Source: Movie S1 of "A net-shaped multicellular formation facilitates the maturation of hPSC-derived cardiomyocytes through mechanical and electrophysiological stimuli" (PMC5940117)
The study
The authors turn human pluripotent stem cells into cardiomyocytes with small molecules (CHIR99021, then IWP-2). The cultures take on different multicellular forms, called net-shaped and sheet-shaped, and the authors compare the two in movement, structure, gene expression and drug response.

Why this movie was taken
It is the net-shaped example, at day 15 of differentiation; a companion movie shows the sheet-shaped form. Cells are unlabelled and no drug is mentioned. The video was taken on an Olympus CX41 microscope. The first frame is the plain greyscale view; the last shows a similar field with a colour overlay of lateral (horizontal) velocity, computed by cross-correlation speckle tracking. The colour bar runs from -480 (blue) to 480 (red) pixels/s, with green near zero; the paper's key is red for rightward, blue for leftward, deeper colour for faster. The colours are computed, not fluorescence. Axes are in pixels. No clock or micrometre scale is seen in these two frames. The exact cell line is not stated, and other displays may appear between them.

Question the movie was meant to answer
How does a net-shaped cardiomyocyte culture move, where, in which direction and how fast?

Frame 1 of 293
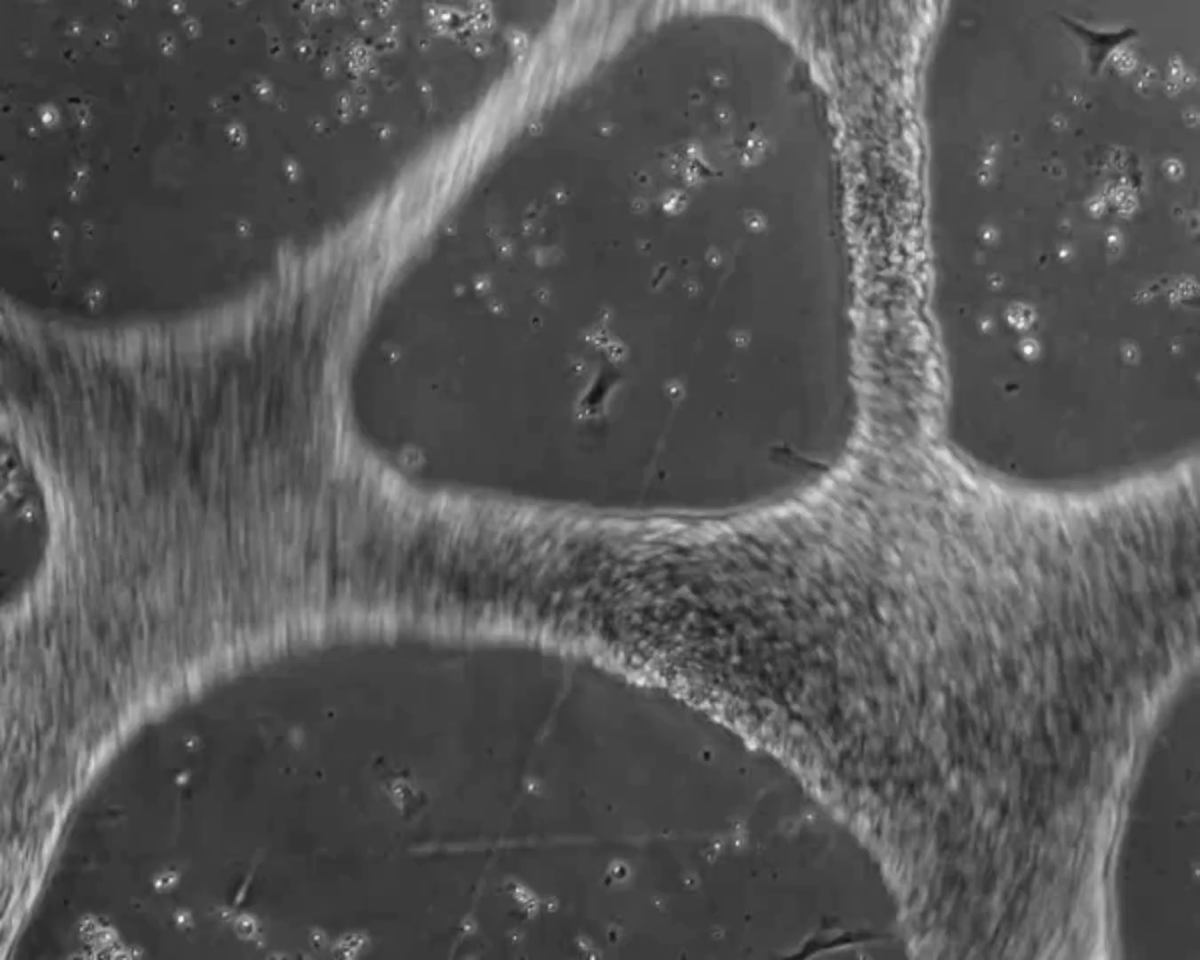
This is a net of human cardiomyocytes made from pluripotent stem cells, at day 15, when such cultures usually beat spontaneously. Thick multicellular strands meet at broad junctions and enclose nearly cell-free gaps, which hold only debris and a few spread, probably non-muscle cells. The gaps' smooth, concave borders suggest that the tissue is under tension, pulling itself into cables between junctions.

In cardiomyocytes generally, an action potential admits calcium, the sarcoplasmic reticulum releases more, and myosin pulls on actin until calcium is removed. Gap junctions pass the excitation on, so a connected net can beat together. Each strand's movement then depends on its own force and on how its neighbours and attachments load it. The experiment maps that movement; because the map shows horizontal velocity, vertical motion will be missing from it.

The net may already be mid-beat. Tissue around the left junction is drawn into near-vertical streaks that keep their direction across differently oriented strands and at their edges, while debris in the gaps and the central tissue stay sharper. That fits motion blur from uneven, largely vertical displacement, though aligned cells could contribute. One frame cannot establish beating, its rate or where it starts.

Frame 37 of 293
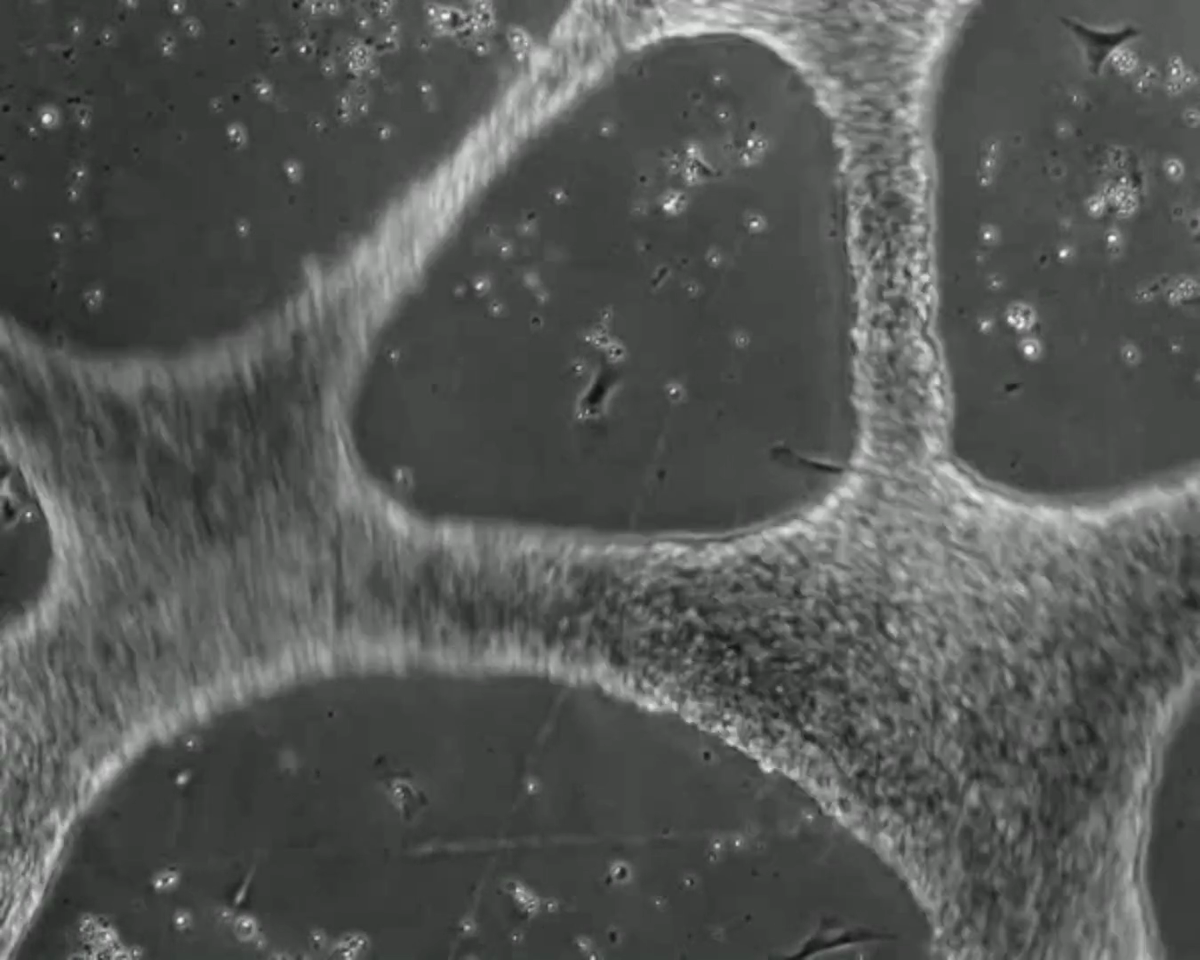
The connected net makes one large, rapid excursion and largely recoils, which fits a spontaneous beat. The left junction goes up, then right, then down and back left, while the right junction drops, swings right, then rises and returns. The two therefore travel in loops that turn opposite ways, and the bridge between them rocks. The vertical strand swings right by most of its own width. By the end the net is back on the left but sits lower than at first, so its return is incomplete. Gap debris stays in place, and the moving strand briefly exposes a stationary spindle-shaped cell, so tissue is moving, not the stage. The strands are probably only loosely held to the dish, letting force travel along them.

The diagonal strand thins and steepens at the extreme, as if stretched by tissue elsewhere; direction alone does not show which cells contract. Streaks shorten and tilt as the junction's motion changes, supporting motion blur. The opening image is held for the first 24 frames, so that stillness is not rest between beats; once images change, the net is never wholly still.

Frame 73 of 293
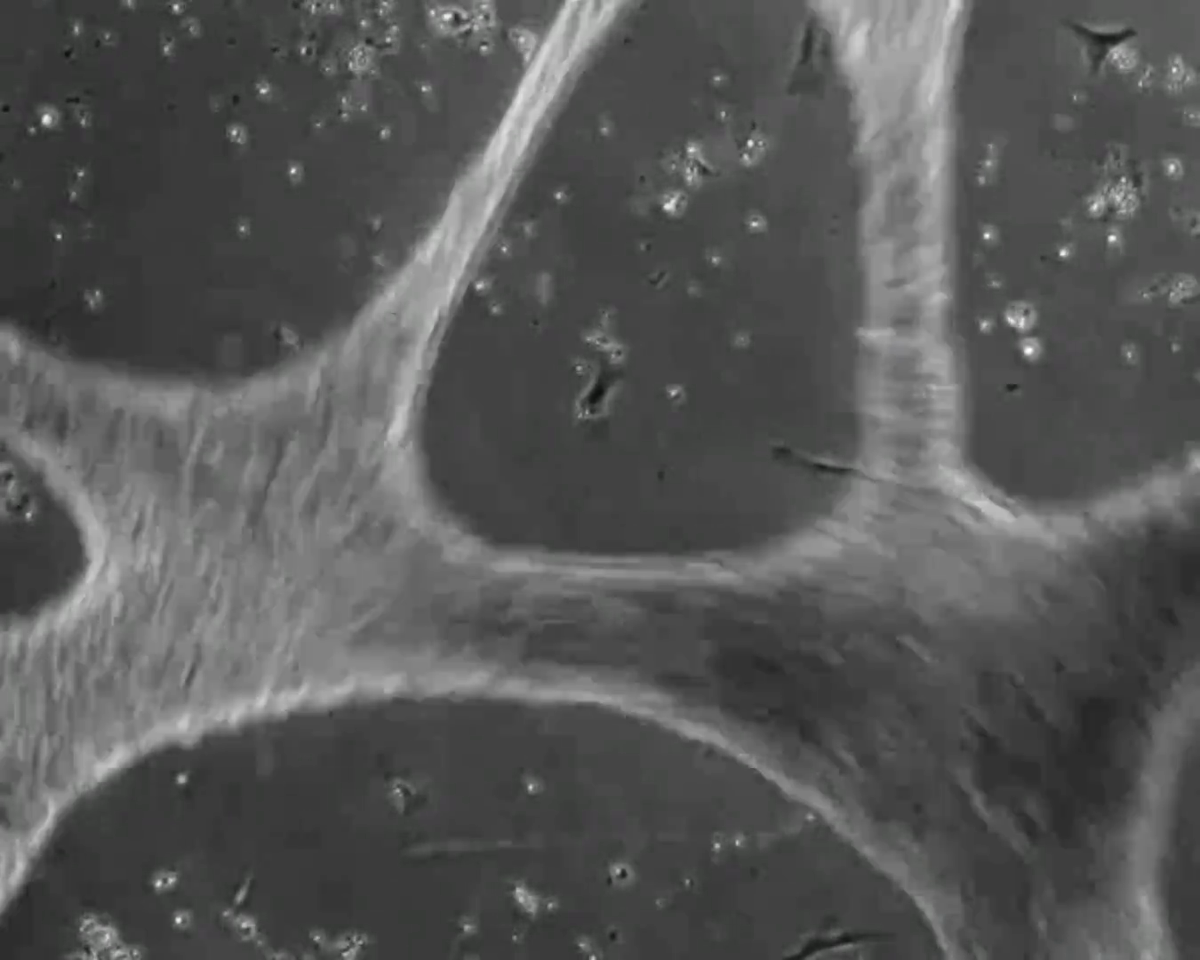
The net swings and recoils three more times at nearly even intervals, about 13 to 14 recorded images per cycle, which strengthens the case for spontaneous, rhythmic beating; without a clock this is not yet a rate. The swings are not equal. In the first (near frame 43) the right junction drops about one and a half to two times as far as in the next two, and the vertical strand goes less far right. A stronger or differently loaded contraction could do this. In every cycle the left junction rises before the strand reaches its rightmost point, then drops as it returns.

The regions do not travel as one sheet. At the end of the last swing the vertical strand turns leftward first and fast, while the left junction has barely started back and is mainly sinking. The gap between them narrows by roughly a seventh, and the diagonal strand thins again. Active shortening of the bridging strand, or pulling and recoil elsewhere, could do this. Excitation may still be nearly synchronous, because force and attachment differ along each strand.

Streaks now run across the vertical strand but steeply through the left junction, and their direction changes between moments, so they mainly record motion rather than fixed cell alignment. Horizontal velocity will capture only part of this.

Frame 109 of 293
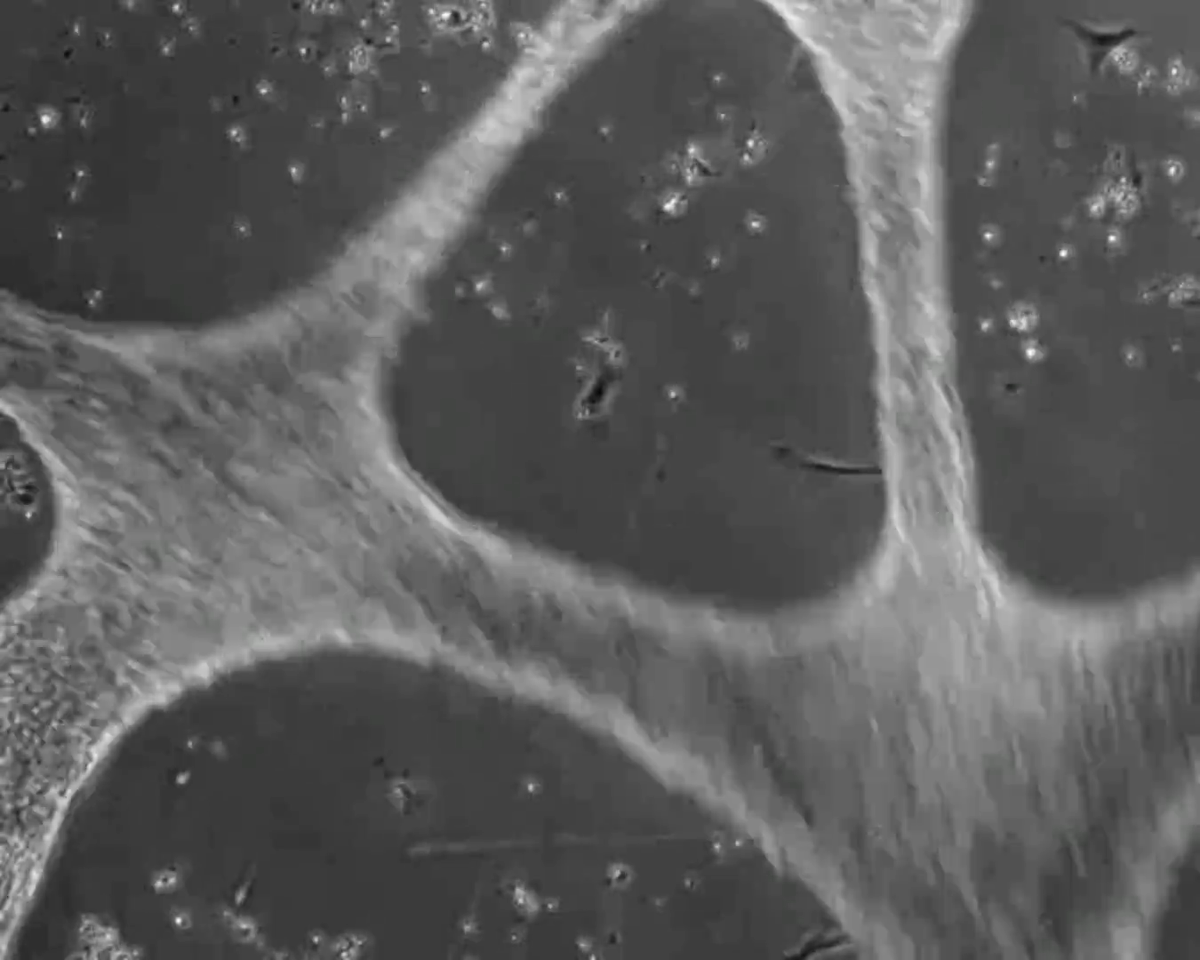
The net keeps beating at the same regular interval, with its regions out of step. The right junction and vertical strand swing right and down twice, return up and left each time, then move again, and this third drop is already deeper than the two before. The left junction reaches its lowest and highest points about five recorded images after the right, more than a third of a cycle, so one side rises during much of the time the other sinks. At each leftward position the right junction shows crisp, round grains, so it has almost stopped, while the left junction twice still streaks vertically. Now this reverses: the right junction streaks steeply while the far-left branch is sharp.

The vertical strand also bends, its base displaced right and down while its upper part stays left, so it flexes rather than swinging as a rigid bar. In one human stem-cell-derived monolayer, excitation travelled at about 20 cm/s, crossing a 6 mm well in some 30 ms (PMC5570338), and in another the order of contraction did not follow the order of excitation (PMC7511828). These lags therefore probably owe more to uneven force, elasticity and attachment than to conduction delay. Without a calcium or voltage signal, active contraction cannot be separated from elastic recoil.

The same tissue alternating between grains and streaks settles that the streaks are mainly motion blur.

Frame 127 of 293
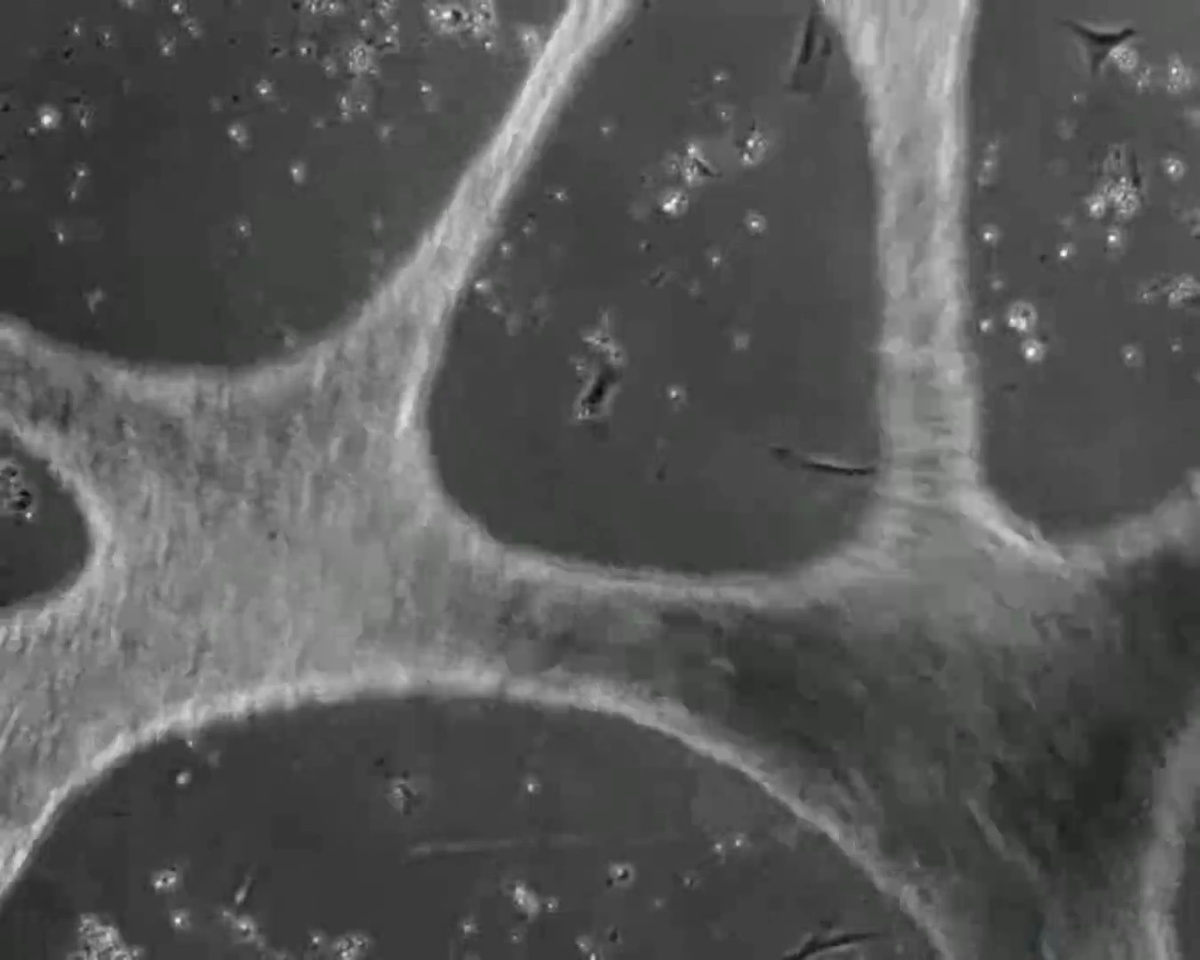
The net goes through about one and a third more cycles, and the first is much the deeper: the right junction drops nearly twice as far as in the second, while the vertical strand goes less far right. A similar deep swing came five cycles earlier, near frame 43, so beats vary in size within a steady rhythm; the cause is not visible.

The regions turn in the repeated order. The right junction reaches its low point about five recorded images, over a third of a cycle, before the left. It rises while the left is still descending, and is granular and nearly still at its top while the left streaks upward. It drops and turns up again, and the left is now sinking behind it. A travelling mechanical wave, conduction delay or unequal loading could give this sequence.

The upper junction descends into view as the right junction rises, as it has in every cycle. The vertical strand between them shortens without buckling and the enclosed gap loses at least a fifth of its height; then the upper junction withdraws beyond view, exposing the stationary cell again. This is real shortening between two junctions, not just side-to-side swinging, and fits active contraction or recoil from stretch. Because it is largely vertical, a horizontal velocity map would miss most of it.

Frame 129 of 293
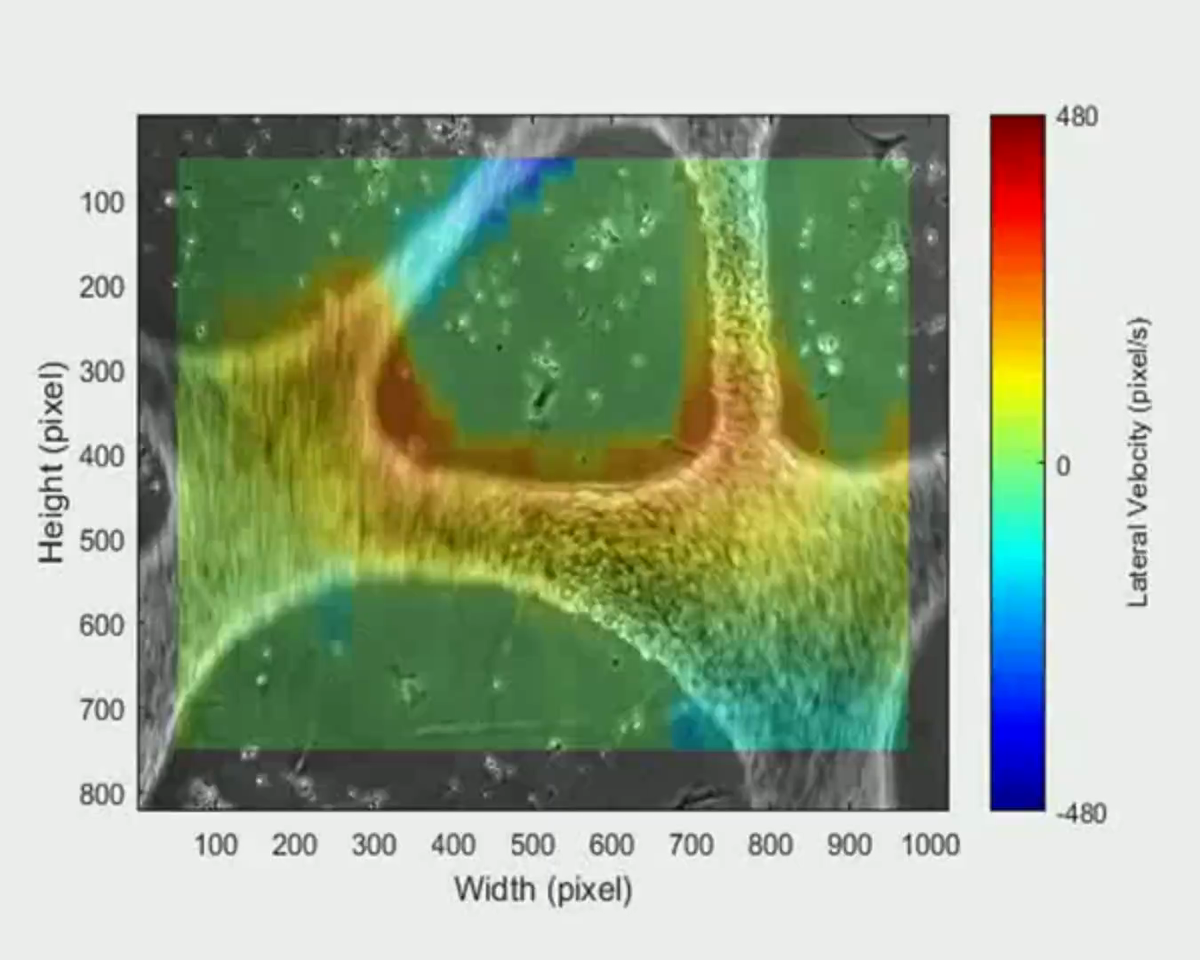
The net's regions move differently at the same instant, and the map now gives the lateral part. The image beneath it is the opening image again, so this replays the start of the recording rather than continuing the last swing. The bridging strand and the corners around the enclosed gap move right, while the tissue below the right junction drifts slowly left. Between the opening image and the next recorded one, that lower tissue mainly drops, so it is probably pivoting as it sinks, as expected if uneven forces act through a connected net.

The upper diagonal strand reads fast leftward, but the same two images show it riding steeply upward with a slight rightward shift. A slanted strand moving up can register as moving left, so this reading probably does not mean that the strand's ends converge. Much of the far-left tissue reads near zero yet carries steep streaks, because it too is rising, unseen by this map. Gap debris also reads near zero, so the stage is still; the coloured fringes inside the gaps probably come from analysis windows overlapping tissue edges. One map cannot separate contraction from recoil.

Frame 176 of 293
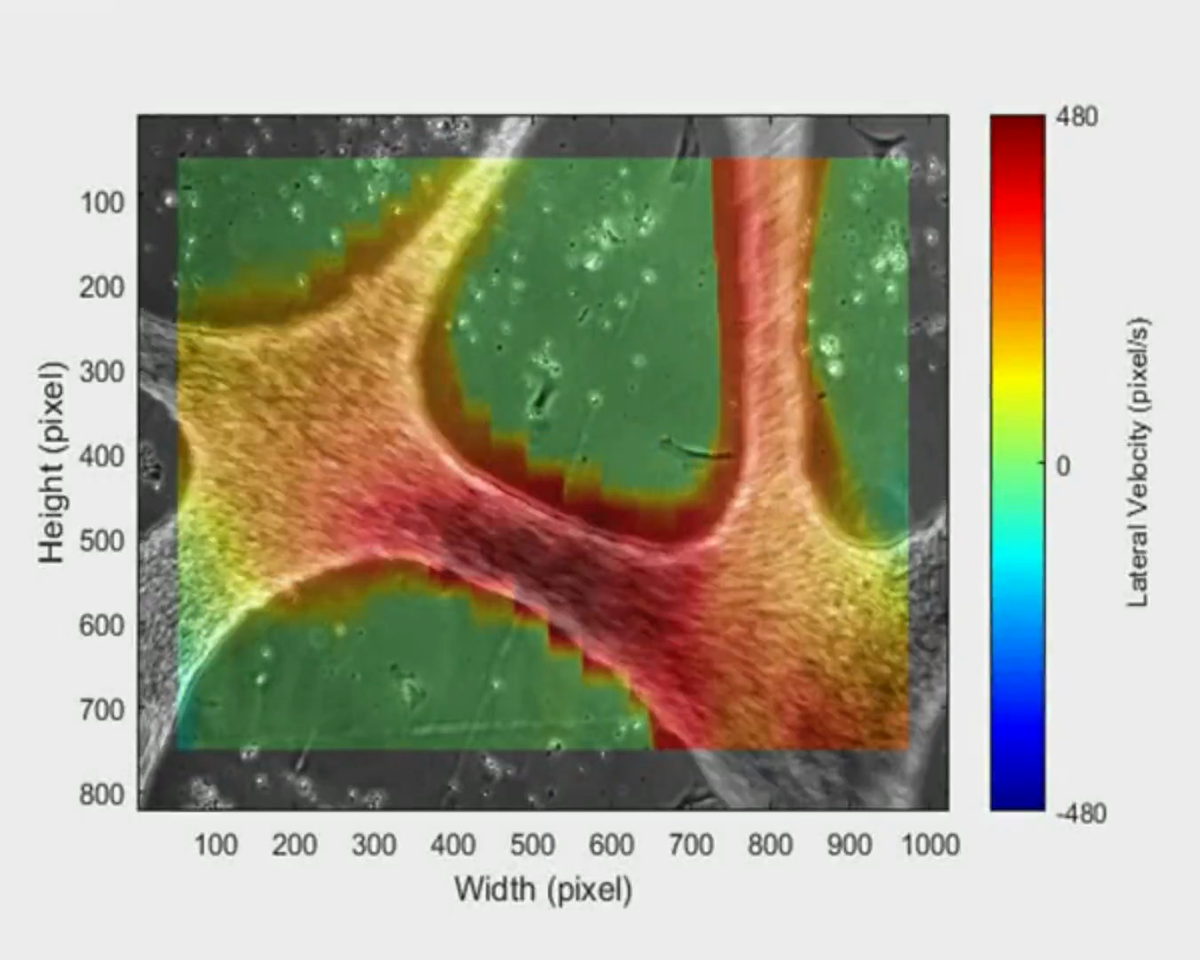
The net makes one broad rightward swing, the first swing of the recording seen again in five recorded images, each held for about twelve frames. The left junction accelerates first, after rising, and nearly all the tissue joins it. The bridging and vertical strands then reach near the top of the scale. The left junction is already slowing while the lower right junction speeds up, and the far-left edge is starting leftward.

The right junction meanwhile drops by about a strand's width, the upper junction withdraws from view and the left junction rises, then begins to sink, so the vertical strand lengthens and the bridge tilts. The vertical strand is therefore probably being re-extended by relaxation or by a pull elsewhere.

The left leads here, whereas the right led the earlier vertical motion. That favours looping, rotating motion of a loosely tethered net over a simple wave from one side. Comparing how far tissue shifts between images with its mapped speed puts successive images about 0.05 s apart. If the map's calibration is right, the 13.6-image cycle seen earlier lasts about 0.6 to 0.85 s, or roughly 70 to 100 beats per minute.

